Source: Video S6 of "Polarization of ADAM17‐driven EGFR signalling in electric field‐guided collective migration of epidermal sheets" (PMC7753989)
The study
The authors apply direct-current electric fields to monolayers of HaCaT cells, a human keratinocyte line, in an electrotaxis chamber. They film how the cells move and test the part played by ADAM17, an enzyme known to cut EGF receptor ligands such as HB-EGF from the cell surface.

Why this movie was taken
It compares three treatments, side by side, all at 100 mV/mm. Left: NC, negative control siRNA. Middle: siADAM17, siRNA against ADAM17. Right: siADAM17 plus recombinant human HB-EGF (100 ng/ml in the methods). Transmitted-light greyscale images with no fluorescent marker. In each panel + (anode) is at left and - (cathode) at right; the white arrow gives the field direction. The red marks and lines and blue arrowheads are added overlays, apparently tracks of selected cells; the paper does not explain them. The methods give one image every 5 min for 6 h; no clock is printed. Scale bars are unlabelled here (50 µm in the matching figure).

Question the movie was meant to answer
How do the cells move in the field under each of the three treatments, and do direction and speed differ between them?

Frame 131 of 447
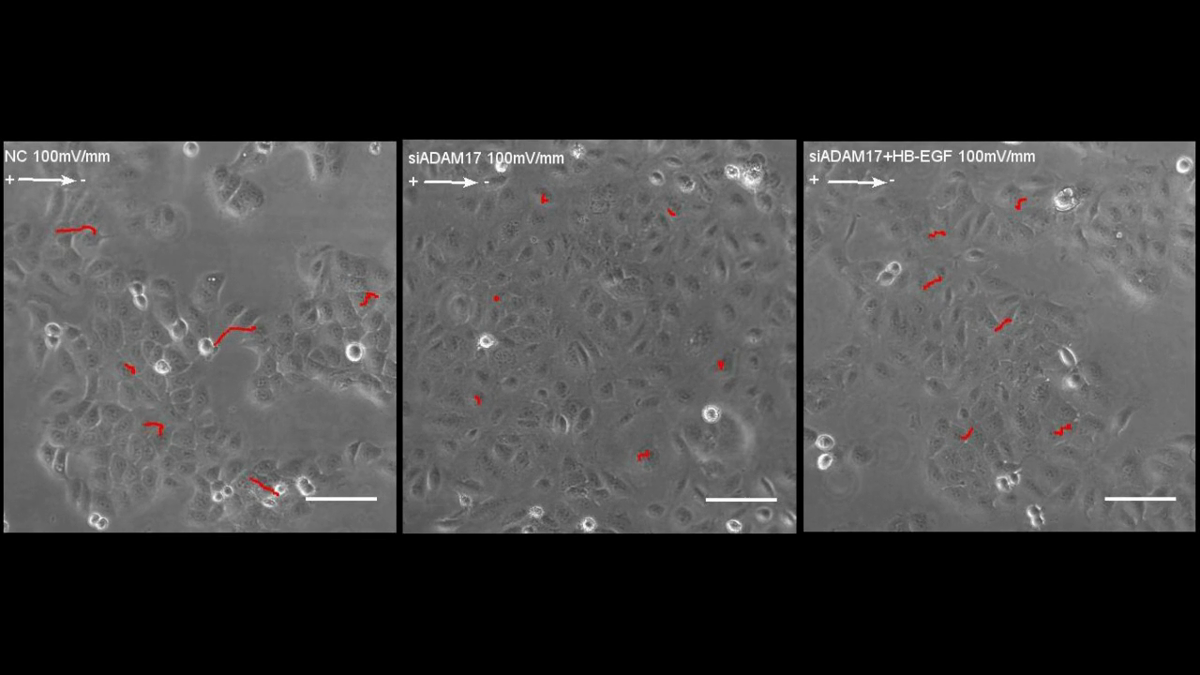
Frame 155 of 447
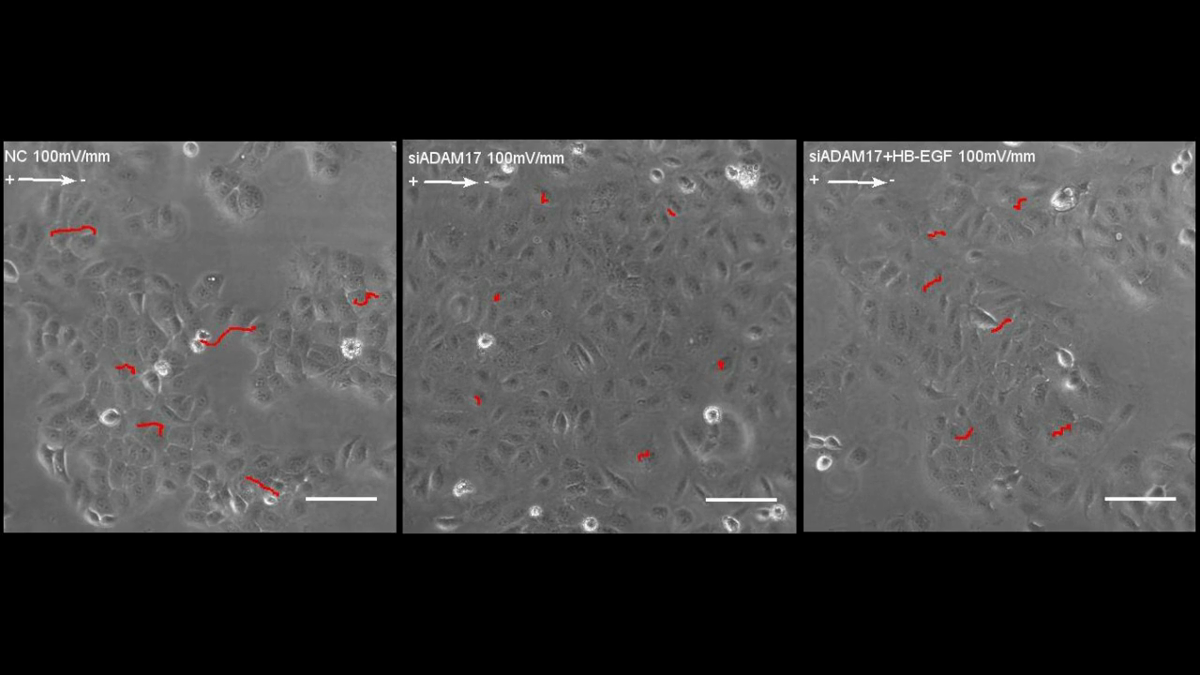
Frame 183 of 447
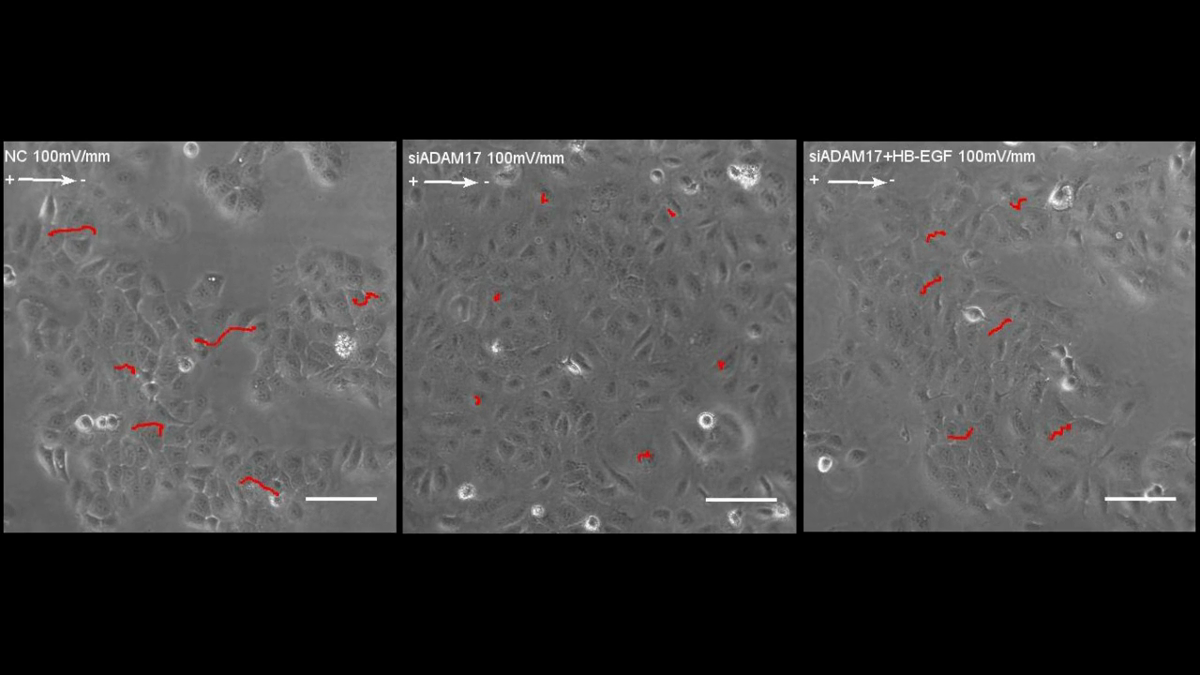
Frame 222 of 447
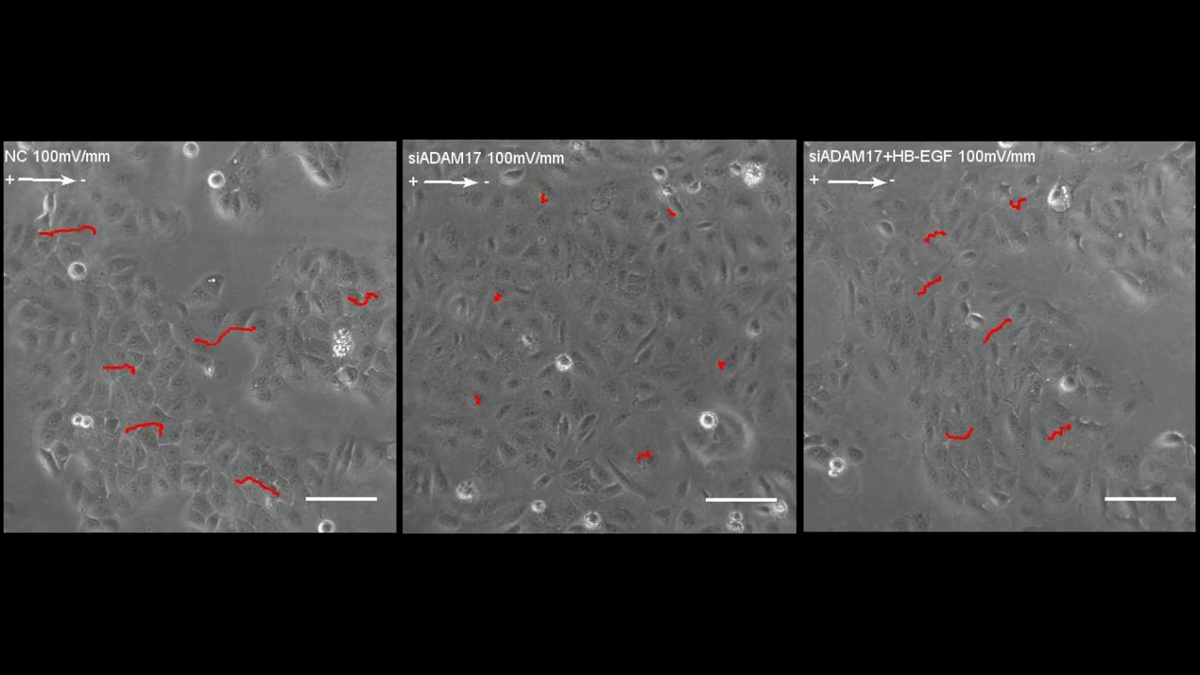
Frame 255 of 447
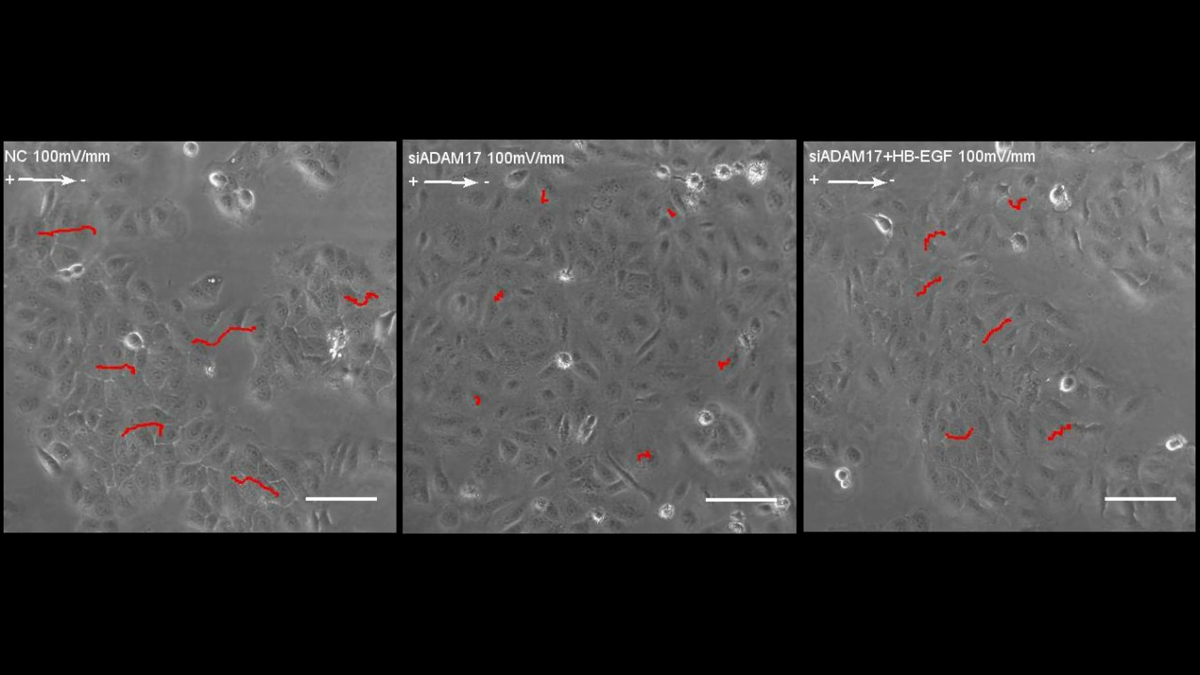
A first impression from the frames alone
A failing control cell comes loose and ends up cathodal of its start, against the anodal migration around it. Seen: the lower body of the three-lobed cluster stays bright and rough from about frame 35. From about frames 155-183 it shifts toward the cathode, sits further back at frame 189, then lies tens of micrometres further cathodal by frame 198 (about 40 µm in roughly 11 min if the bar is 50 µm). It then stays lodged at the island edge as a rough speck. The notes did not follow this cell. Inference: this is too fast and erratic for keratinocyte crawling, so a weakly attached dying cell is probably being carried. The knockdown remnant also went cathodally, so loose bodies in two sheets drifted the same way. Established knowledge: fluid next to a negatively charged chamber surface flows toward the cathode in a DC field (electro-osmosis), whereas electrophoresis alone would usually pull negatively charged cells to the anode. If electro-osmosis is the cause, attached HaCaT cells migrate upstream, and any secreted factor could be swept to their cathodal side.

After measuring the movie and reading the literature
A dying cell slides against the crawling sheet
In a skin-cell sheet crawling toward the positive electrode, one dying cell came loose, swung back and forth and ended about 35 micrometres toward the negative electrode; 5 of 7 loose bodies followed under the field ended that way, but the films cannot say what moved them.

Keratinocyte sheets in this assay crawl toward the anode. The first reader noticed one failing control cell that ended cathodal of its start, and proposed that field-driven fluid carried it. The tests that would show this (field off or reversed, beads, altered viscosity) are absent from these movies, so the cause is untested.

The event is real. Each image is shown about four times, giving about 73 time points, 5 min apart by the Methods. The lower body of the three-lobed cluster first drifts anodally with the sheet. From frame 155 it moves about 17 µm cathodally over 35 min, snaps back about 20 µm anodally in one step, dims and turns granular, then moves about 32 µm cathodally in one step and sticks at the gap edge. A large bleb swells on its cathodal side. Registration shifts of at most 0.7 px along x exclude stage drift. The steps are 13-21 times faster than the published cell speed, so the body is very probably passive. Its backward snap suggests a tether and makes it a poor flow gauge.

I then looked for other free bodies. Five of seven, in five of eleven independent field-on panels, end cathodal. The clearest is a dead cell in the ADAM17-knockdown sheet that travels nearly 200 µm almost along the field, with up to 48 µm in one step. A granular body in Movie S3 crosses bare gap by about 50 µm, one in Movie S4 by about 20 µm, and a slow one in the TAPI-2 panel goes about 28 µm. The S4 knockdown panel is the same footage as here and is not counted.

Several results go against a simple flow. In Movie S5 one small body moves across the field and a refractile one moves anodally. Five of six axial movers is not significant (sign test 0.11), and bodies were picked by eye. Long-lived bright bodies in general show no cathodal bias. In the field-free panel a small granule moved about 18 µm, as slowly as the TAPI-2 case.

I accept passive displacement of this cell, and a cathodal tendency at about even odds. Electro-osmosis, axial pressure flow, cell-generated transport and chance all remain open. Nothing shows that cells steer by such flow.

The figure of this experiment and the text read do not mention loose bodies. The nearest paper opened already measured bead drift by electro-osmosis in an electrotaxis chamber, so this is a new case of a known kind.

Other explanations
Rivals for the cause of the push:
1. Cell-generated movement (neighbours, rearward transport on lamellae, recoil of a tether): about 30%. For: the 20 µm anodal snap looks like recoil; the NC body lodges beside an active ruffle; S3 Control and S4 NC bodies end at the anodal face of cathodal-side cells. Against: up to 48 µm per 5 min past several cells in siADAM17.
2. Pressure-driven axial flow or tilt: about 20%. For: cathode is always at right, so field and laboratory axes are confounded. Against: same sign in 5 panels, though a shared set-up bias is possible.
3. No common cause (chance, selection by eye): about 20%. 5 of 6 axial movers cathodal, one-sided sign test 0.11; not blind.
Checks on the event: two different cells at f187 and f195, about 5%; stage drift or splice, excluded.

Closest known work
PMC7500600 (opened at passages) is the nearest: Dictyostelium electrotaxis at 7 V/cm, where 1 µm beads were carried by electro-osmosis at about 8.8 µm/s and the effect on migration was judged negligible. Same: passive bodies can be moved by field-driven flow in an electrotaxis chamber. Differs: calibrated beads, other cell, buffer and field. Left as new: only that dying HaCaT bodies at 100 mV/mm can end cathodal of their start, against the sheet.
PMC10349865 (not opened; abstract opening only): keratinocyte and fibroblast separation by electrotaxis. PMC4437307 (not opened; abstract opening only): keratinocyte galvanotaxis and hypoxia. 
From memory, not found by searches 34 and 35, so untested: fish-keratocyte work weighing electro-osmosis against electrophoresis, and work reversing galvanotaxis with boundary-layer viscosity.

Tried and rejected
Stage drift, splice and frame-order error. Automated blob linking with jump search returned mostly mitotic roundings and missed the known NC jump, because its f187-191 tracklet is too short, so its silence is not evidence. Long-track drift relative to local sheet: no general cathodal bias. Rejected on viewing: S4 NC bright granules (inside cells) and an S1 EF line (a cell border). S5 refractile body: anodal, perhaps cell-borne, but counted against. Tracking of the S5 small body failed (stuck on a neighbour); its upward motion is read by eye. S2 projection: no clear free body. Searches 30, 31, 34, 35 and 37 showed no paper on passive bodies in keratinocyte electrotaxis.

